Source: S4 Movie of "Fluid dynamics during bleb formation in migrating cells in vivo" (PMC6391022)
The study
The authors film primordial germ cells inside living zebrafish embryos. Blebs are rounded protrusions of the plasma membrane that detaches from the underlying cortex. They measure cell volume and cytoplasmic flow around bleb formation, and test whether the water channels aquaporin 1 and 3, proposed elsewhere to be needed for it, play a role.

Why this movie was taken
It belongs to the aquaporin test. The embryo was injected with morpholinos against aqp1a and aqp3a (400 µM each in the related experiment); other embryos received a control morpholino. The germ cells of this line carry mCherry on the plasma membrane, and GFP mRNA was co-injected to confirm injection. The related imaging was spinning-disk confocal, at 12-16 h post fertilization, every 5 s. The movie shows one cell as a computed 3D surface, drawn as a grey mesh on white; the grey shade is not described as a signal. Single panel, 13 frames; the printed clock runs from 00:00 to 01:00 (min:s), consistent with 5 s per frame. Scale bar 5 µm.

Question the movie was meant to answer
How does the shape of a germ cell change over one minute under aquaporin morpholino treatment, and does it form blebs?

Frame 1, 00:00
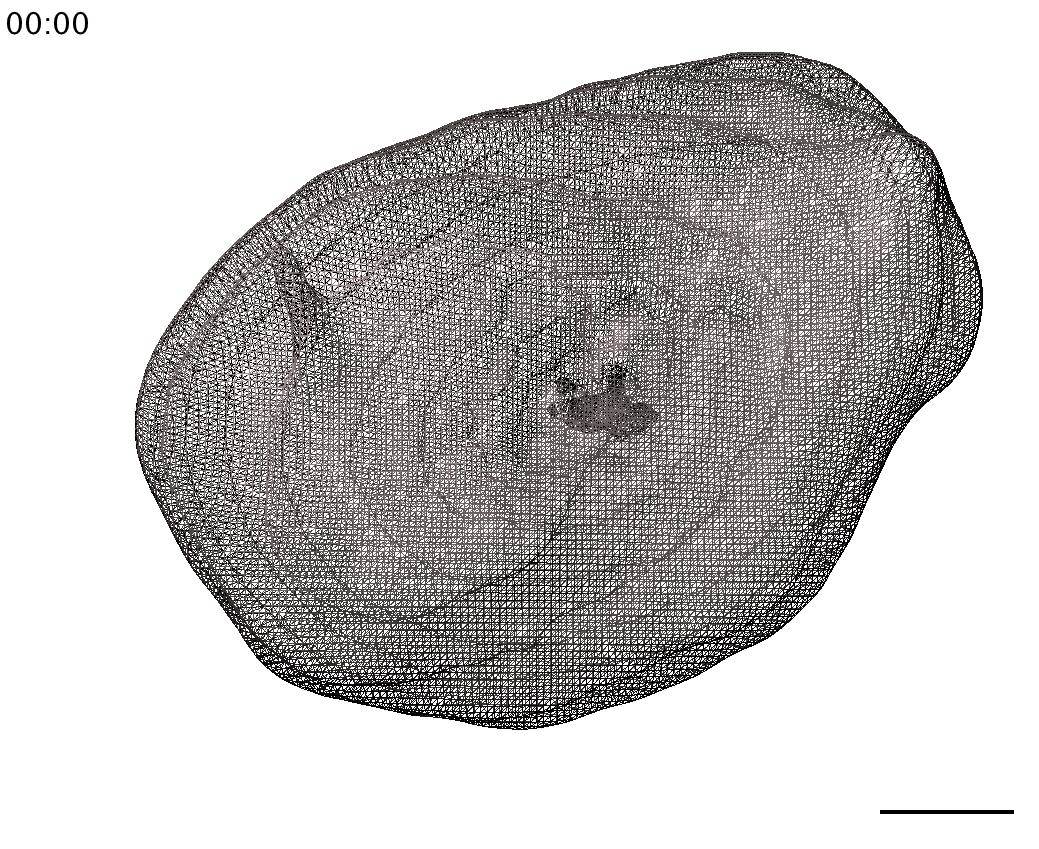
A primordial germ cell sits here at one moment of its migratory life, enclosed by a plasma membrane whose mCherry label was used to compute this surface. Beneath that membrane lies a contractile actomyosin cortex, tethered to it by linker proteins such as ezrin. In zebrafish germ cells, other work shows that myosin contraction pressurises the cytoplasm; where the cortex breaks or the membrane lets go, cytoplasm pushes the membrane out as a bleb within seconds. Actin then reassembles under the bleb, which is retracted or, at the leading edge, stabilised to advance the cell.

What fills the bleb is the question: cytoplasm displaced from the cell body, or water entering locally through aquaporins. Morpholinos against aqp1a and aqp3a should impair blebbing if those channels are essential, though the movie itself cannot show how complete the knockdown is.

The cell is now a broad ovoid, about 30 µm long by the scale bar. One end carries low, rounded lobes set off by a shallow indentation, while the opposite end is smoothly curved. The lobes could be young, retracting or stabilised blebs, or static contours; one time point cannot distinguish these. The small dense patch within is probably internal labelled membrane or a reconstruction gap.

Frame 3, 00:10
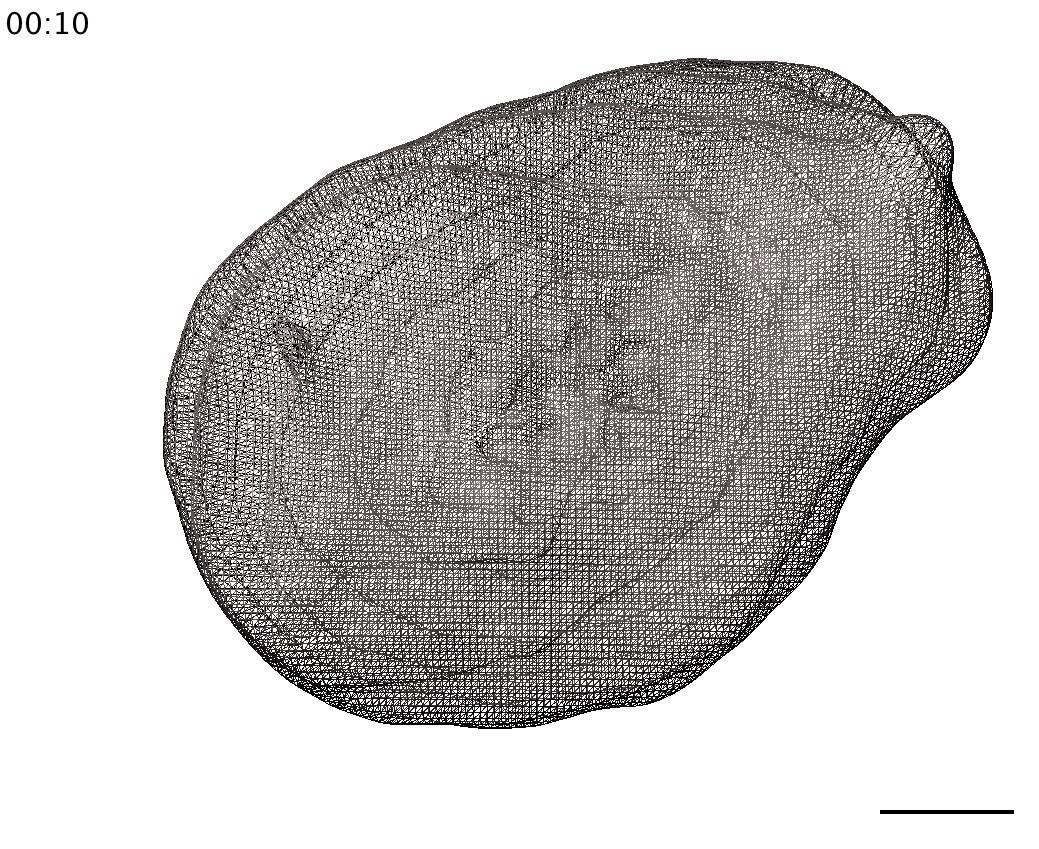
The germ cell starts a small bud at its lobed end, probably a first bleb. A smooth shoulder swells by 00:05 and by 00:10 is a rounded bud about 2 µm wide with a pinched base, standing about 1 µm beyond the starting margin. That speed and shape fit membrane lifting off a small patch of cortex and filling under pressure, although the cortex itself is unlabelled. It is weak evidence that aqp1a/aqp3a knockdown leaves blebbing intact: a germ cell carrying dominant-negative ROK, filmed in the same study, also makes a bud of similar height while staying otherwise nearly still.

Meanwhile the opposite end draws in by about 1 µm over both steps, and the flank below the larger lobe also moves inward by about 0.8 µm, deepening the indentation there. Cortical contraction in these regions probably pushes cytoplasm toward the lobed end, but whole-cell drift or rotation could contribute, and an outline cannot reveal flow or volume. The larger lobe dips by about 0.5 µm and then pushes out about 0.9 µm, so its tip gains little overall; it stands out more mainly because its neighbouring flank receded.

The dense inner patch is gone by 00:05, which favours a transient reconstruction feature over a stable structure.

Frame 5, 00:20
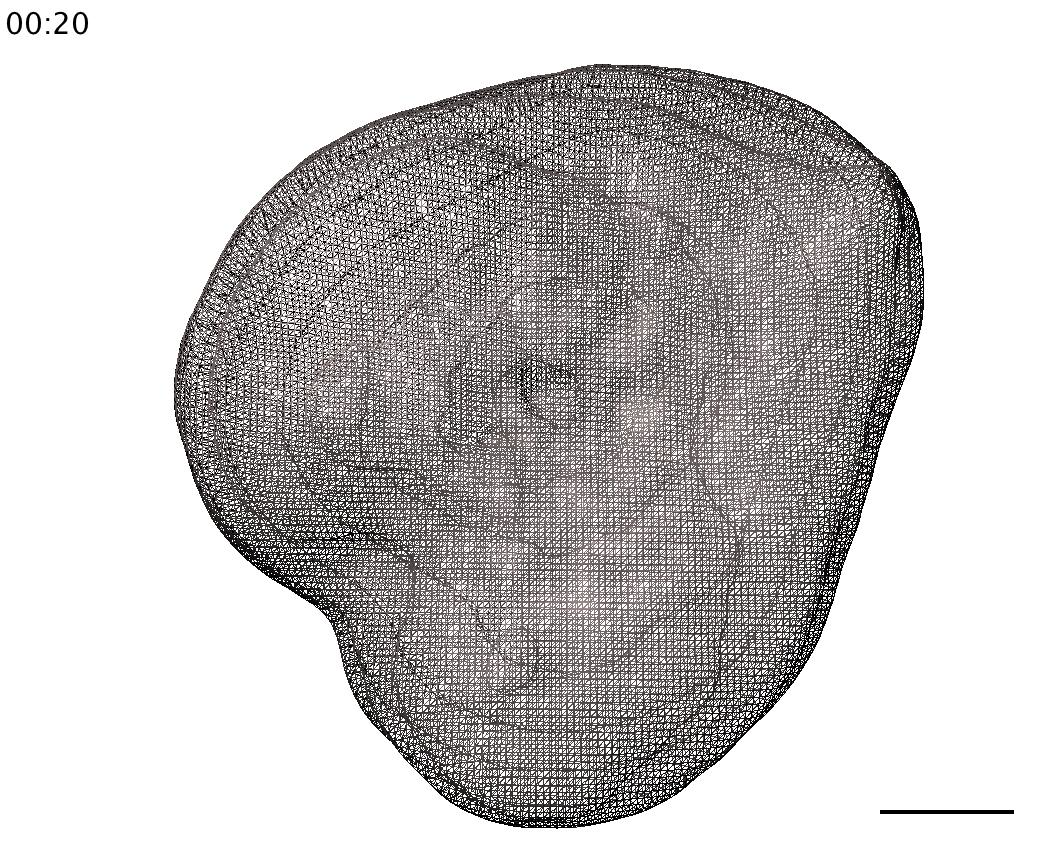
The germ cell now inflates a second, far larger protrusion on a different flank, while the lobed end retracts. By 00:15 the flank beyond the indentation, which had been drawing in, swells outward by up to 2.4 µm. By 00:20 the swelling has shifted along that flank, away from the lobed end: the part that rose first slips back a little, and its neighbour extends about 4 µm past the former cell margin as a smooth dome with a sharp notch on its far side. Membrane peeling from adjacent cortex would spread a bleb sideways like this. Over the same 10 s the small bud flattens away, the larger lobe pulls back about 2.5 µm, and the membrane at the notch draws in by a similar amount.

A turn of the whole cell does not reproduce this change, and the side opposite the dome moves out only slightly. More probably, pressurised cytoplasm is redirected to a weakened stretch of cortex, with the retracting lobes and the indrawn notch supplying some of the volume. Local water entry is not excluded by the outline, but a bulge this large and fast under morpholino treatment argues against a strict need for both aquaporins, if knockdown was effective. The cell's net shape change now runs away from the lobed end.

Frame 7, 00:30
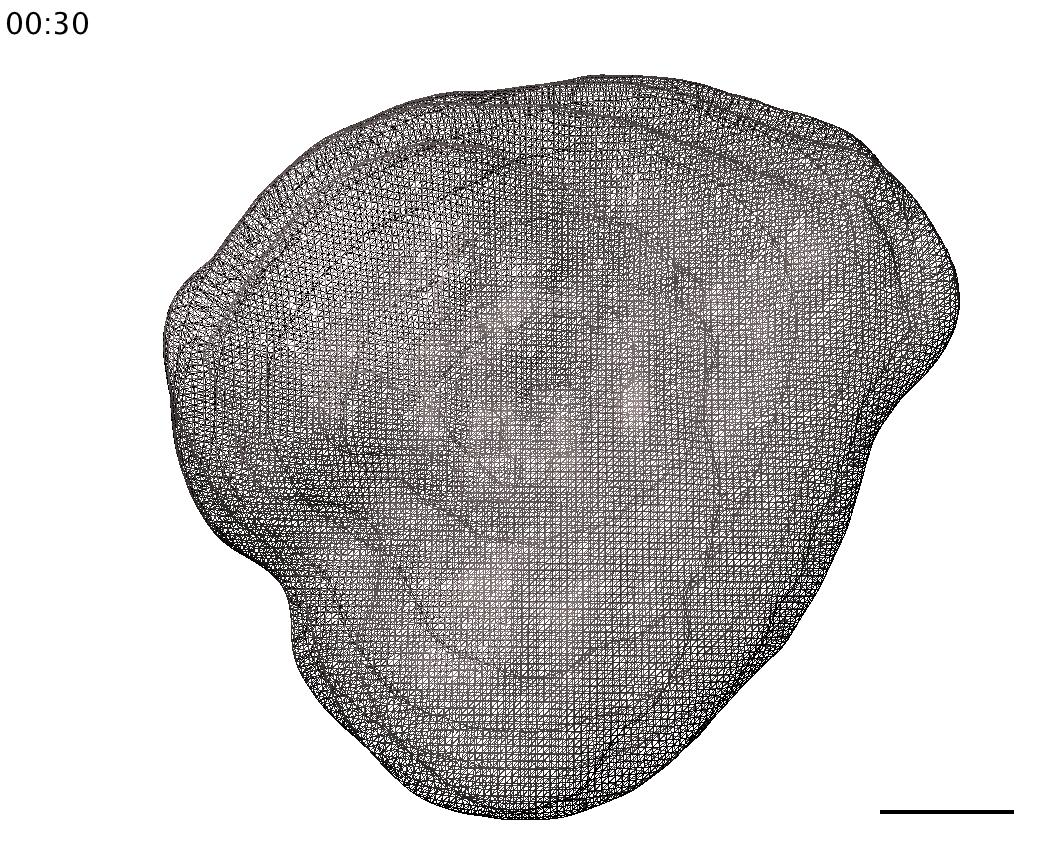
The germ cell's large dome stops advancing, and the lobed end that had just retracted swells again. The dome's tip slips back about 0.3 µm; its flank facing the lobed end draws in by just over 1 µm, while on the notch side the membrane moves outward about 1.7 µm. A stalled tip is what cortex rebuilding under a bleb would produce, though actin is not visible here. Much of the dome's sideways shift, however, looks like a turn of the whole cell: rotating the outline by about 6° accounts for most of the change up to 00:25.

The lobed end pushes out a broad rounded bulge at the place where the larger lobe had pulled back. It advances about 1 µm by 00:25 and about 0.4 µm more by 00:30, roughly 1 µm of it beyond what turning explains, and a concavity again separates it from the dome's flank, which may have supplied cytoplasm. Beyond the notch, a smaller bud sharpens by 00:30, advancing a little over 0.5 µm in the last step. Modest outward pushing at two sites therefore continues under morpholino treatment, with no new large bleb in this interval, and the outline cannot show whether water also enters.

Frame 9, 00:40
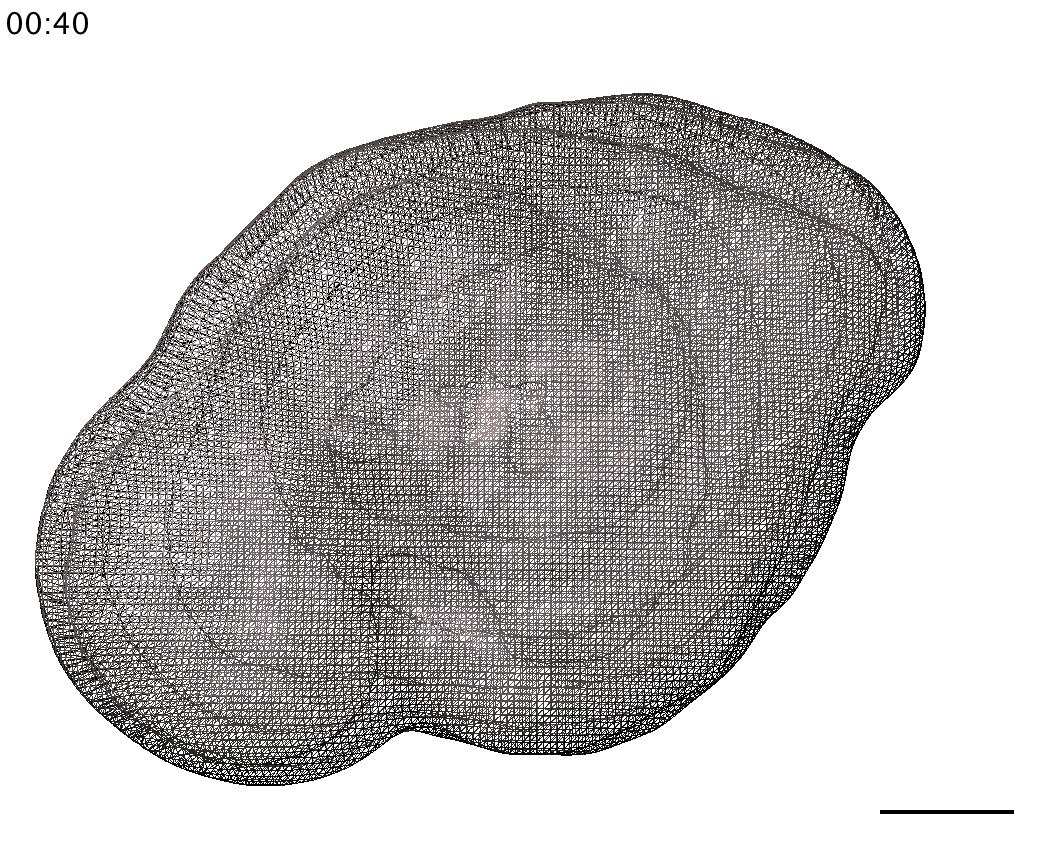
The germ cell throws out its largest bleb yet, over the old notch beside the first dome, so strong blebbing is still possible under aqp1a/aqp3a morpholino treatment. By 00:35 the bud beyond the notch has advanced almost 2 µm, and a second small lobe has swollen more than 2 µm over the notch itself. In the next 5 s the flank around that second lobe balloons into a smooth dome reaching 7-8 µm beyond its 00:30 margin, with a neck about 16 µm wide. The first bud is not carried outward with it: its far side draws in by about 1.6 µm. The second lobe therefore probably marked the weak cortex or loosened membrane from which the detachment spread, though the frames are too far apart to follow its edge. In Dictyostelium, blebs preferentially start where the cell outline is concave [PMC5532237], which would suit an origin at the notch.

The earlier dome slips back slightly by 00:35, then retracts about 2 µm as the new bleb inflates. The lobed end, which briefly sharpened, also draws back by about 1.6 µm. This reciprocal change fits contraction displacing cytoplasm into the bleb and supports the idea that the stalled dome was entering retraction. Without volume or flow measurements, water entry cannot be excluded, nor can residual aquaporin.

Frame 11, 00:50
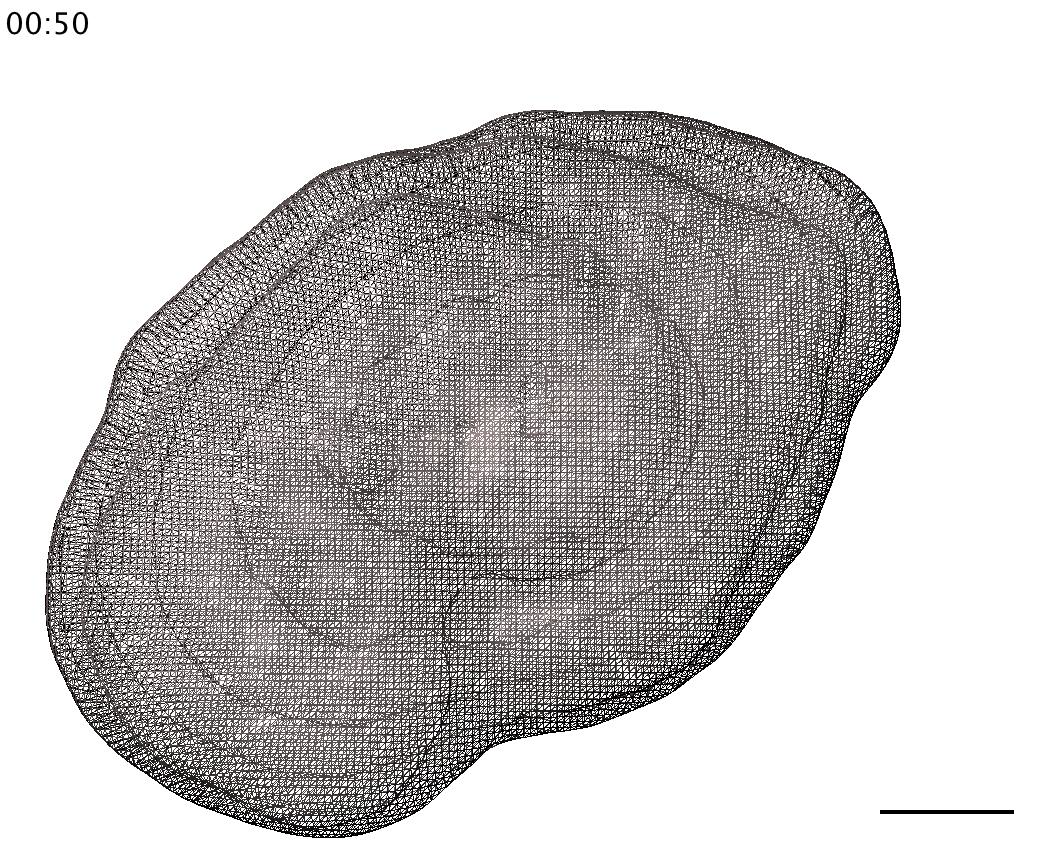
The germ cell finishes inflating its largest bleb and starts to draw it back, still under aqp1a/aqp3a morpholino treatment. By 00:45 the bleb's side nearest the old dome has advanced 2-3 µm and its base has broadened, moving the notch toward the dome and filling the concavity on the other flank. Further membrane detachment at the bleb's edges would widen it this way. By 00:50 no part of the outline advances clearly: the front near the dome holds, while the bleb's outer flank recedes by about 0.7 µm, leaving a small new shoulder beside it. Cortex reassembly probably halts the advance and begins retraction on that flank, though actin is not visible.

The old dome flattens by about 1 µm, mostly during the bleb's last advance, while the lobed end also draws in by about 1 µm over both steps. During the advance these inward movements again fit cytoplasm being displaced into the bleb. Simple drift would not bring opposite ends inward, but an outline cannot test for water entry. After 00:45 nearly every movement is inward, with no visible bulge to receive the cytoplasm; it may go toward surfaces facing or hidden from the viewer.

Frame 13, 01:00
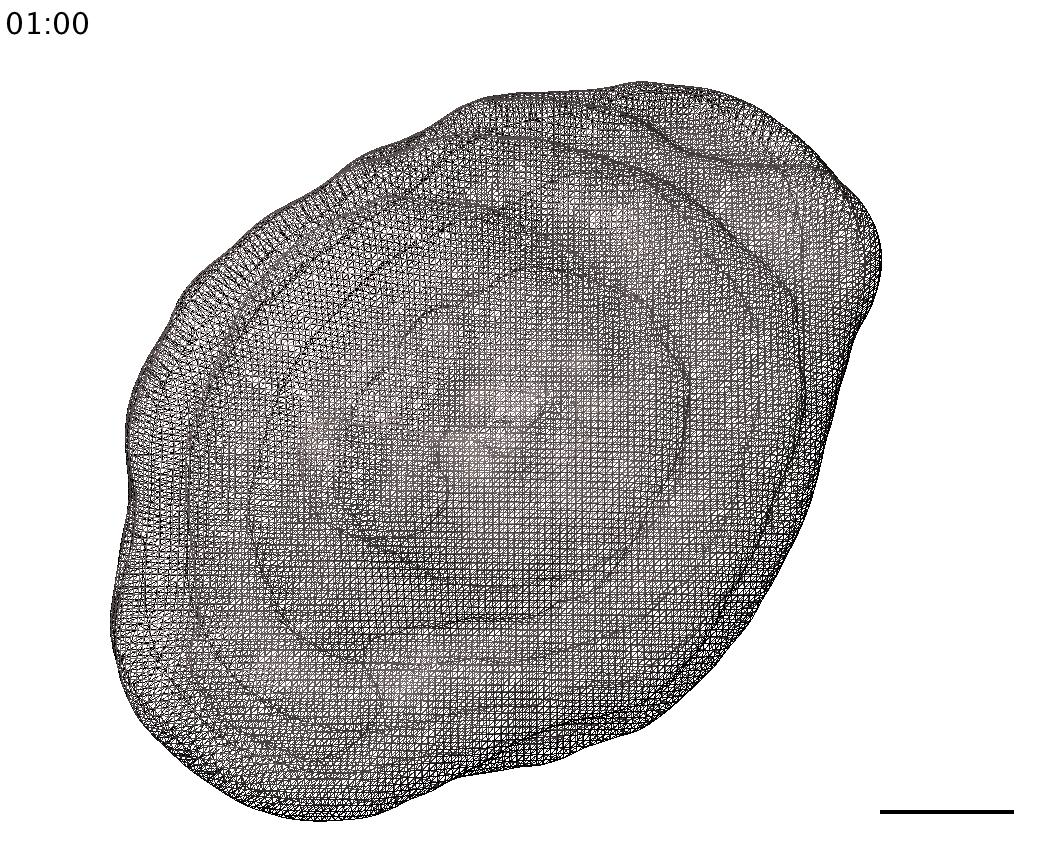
The germ cell keeps retracting its largest bleb and pushes out new bulges at the far side. The bleb's outer flank draws in by just over 1 µm in each 5 s step, about 2.4 µm in all. A rebuilt, contracting cortex would do this. By 00:55 a low dome about 8 µm wide rises 1.3 µm on the long flank leading to the lobed end; by 01:00 it has slipped back, while the hollow between it and the lobed end swells by about 1.7 µm. The bulge may be travelling along the flank toward that end, or a second bleb may have risen next to the first. The flank by the notch beside the old dome also bulges out about 1 µm, nearly erasing the notch.

The lobed end's outer side recedes too, so drift alone cannot explain this. Cytoplasm displaced from retracting regions probably fills the new bulges.

Over the minute the cell blebs repeatedly at changing sites without a lasting front. That argues against a strict need for both aquaporins, but one outline, without a control or knockdown measure, cannot exclude residual channels, water entry or slower blebbing.

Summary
A zebrafish germ cell blebs when actomyosin contraction pressurises its cytoplasm and the membrane lifts off weakened cortex; a rebuilt cortex then stops or retracts the bleb. That mechanism comes from other work, since only the membrane surface is shown here. Under aqp1a/aqp3a morpholino treatment, the cell begins as a broad ovoid and raises a small bud by 00:10, which flattens as a large dome grows on another flank by 00:20. The dome stalls by 00:30 while the lobed end swells again and a small bud forms beyond the notch; part of the change up to 00:25 looks like a slight turn of the whole cell. Between 00:30 and 00:40 the largest bleb extends 7-8 µm beyond the former margin, over the old notch where a small lobe had swelled first, and the old dome retracts. The bleb broadens until 00:45, then draws in on its outer flank, by about 0.7 µm at 00:50 and about 3 µm by 01:00, as new bulges rise at the far side and by the notch next to the old dome. Outward and inward movements at different sites fit cytoplasm being redistributed, but neither flow nor volume is measured.

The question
Yes, this treated germ cell forms blebs, and its shape changes repeatedly over the minute: rounded protrusions inflate within 5-10 s at shifting sites, then stall or retract. The clearest evidence is the dome at 00:15-00:20, the largest bleb at 00:35-00:45 and its retraction from 00:50 to 01:00. Two other cells from the same study give a rough scale. The fastest outward movement of the outline in one 5 s step is about 6 µm here, nearly 4 µm in a cell filmed to show blebbing activity, and under 1 µm in a cell with dominant-negative ROK. The treated cell thus behaves like an actively blebbing cell, though it is larger in outline than either. The movie answers the descriptive question clearly for one cell. It answers the aquaporin question only partly: blebbing argues against a strict need for both channels if knockdown was effective. With no control-morpholino cell, knockdown measure or volume trace shown, it cannot exclude residual channels, other routes of water entry, or altered bleb rate or size.

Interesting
1. A small lobe swells over the old notch by 00:35, before the largest bleb inflates there; a neighbouring bud swells too but partly draws back. The notch may be a favoured site, since Dictyostelium cells bleb preferentially from concave regions [PMC5532237], or the lobe may mark weak membrane-cortex attachment. Confidence is low to moderate: there is one case, at 5 s intervals. Subsecond imaging of membrane, actin and ezrin could test this.

2. The old dome retracts while the largest bleb inflates, and new bulges rise as that bleb draws in. Blebs may compete for a shared pool of pressurised cytoplasm; a mechanical model also predicts that a retracting bleb raises pressure enough to help start the next [PMC4632591]. Confidence is moderate for the timing and low for the cause, because drift or independent cycles could contribute, and at 00:50 the outline shrinks with no visible bulge. Tracking cytoplasmic particles alongside cell volume, or laser-ablating cortex to trigger a bleb, would test it.

3. Bleb sites move around the cell and no front lasts. This may be a non-polarised phase like the tumbling described in other germ cell studies, or an effect of treatment. Confidence is low from one minute. Longer tracking against control-morpholino cells, with an actin or polarity reporter, could separate these.

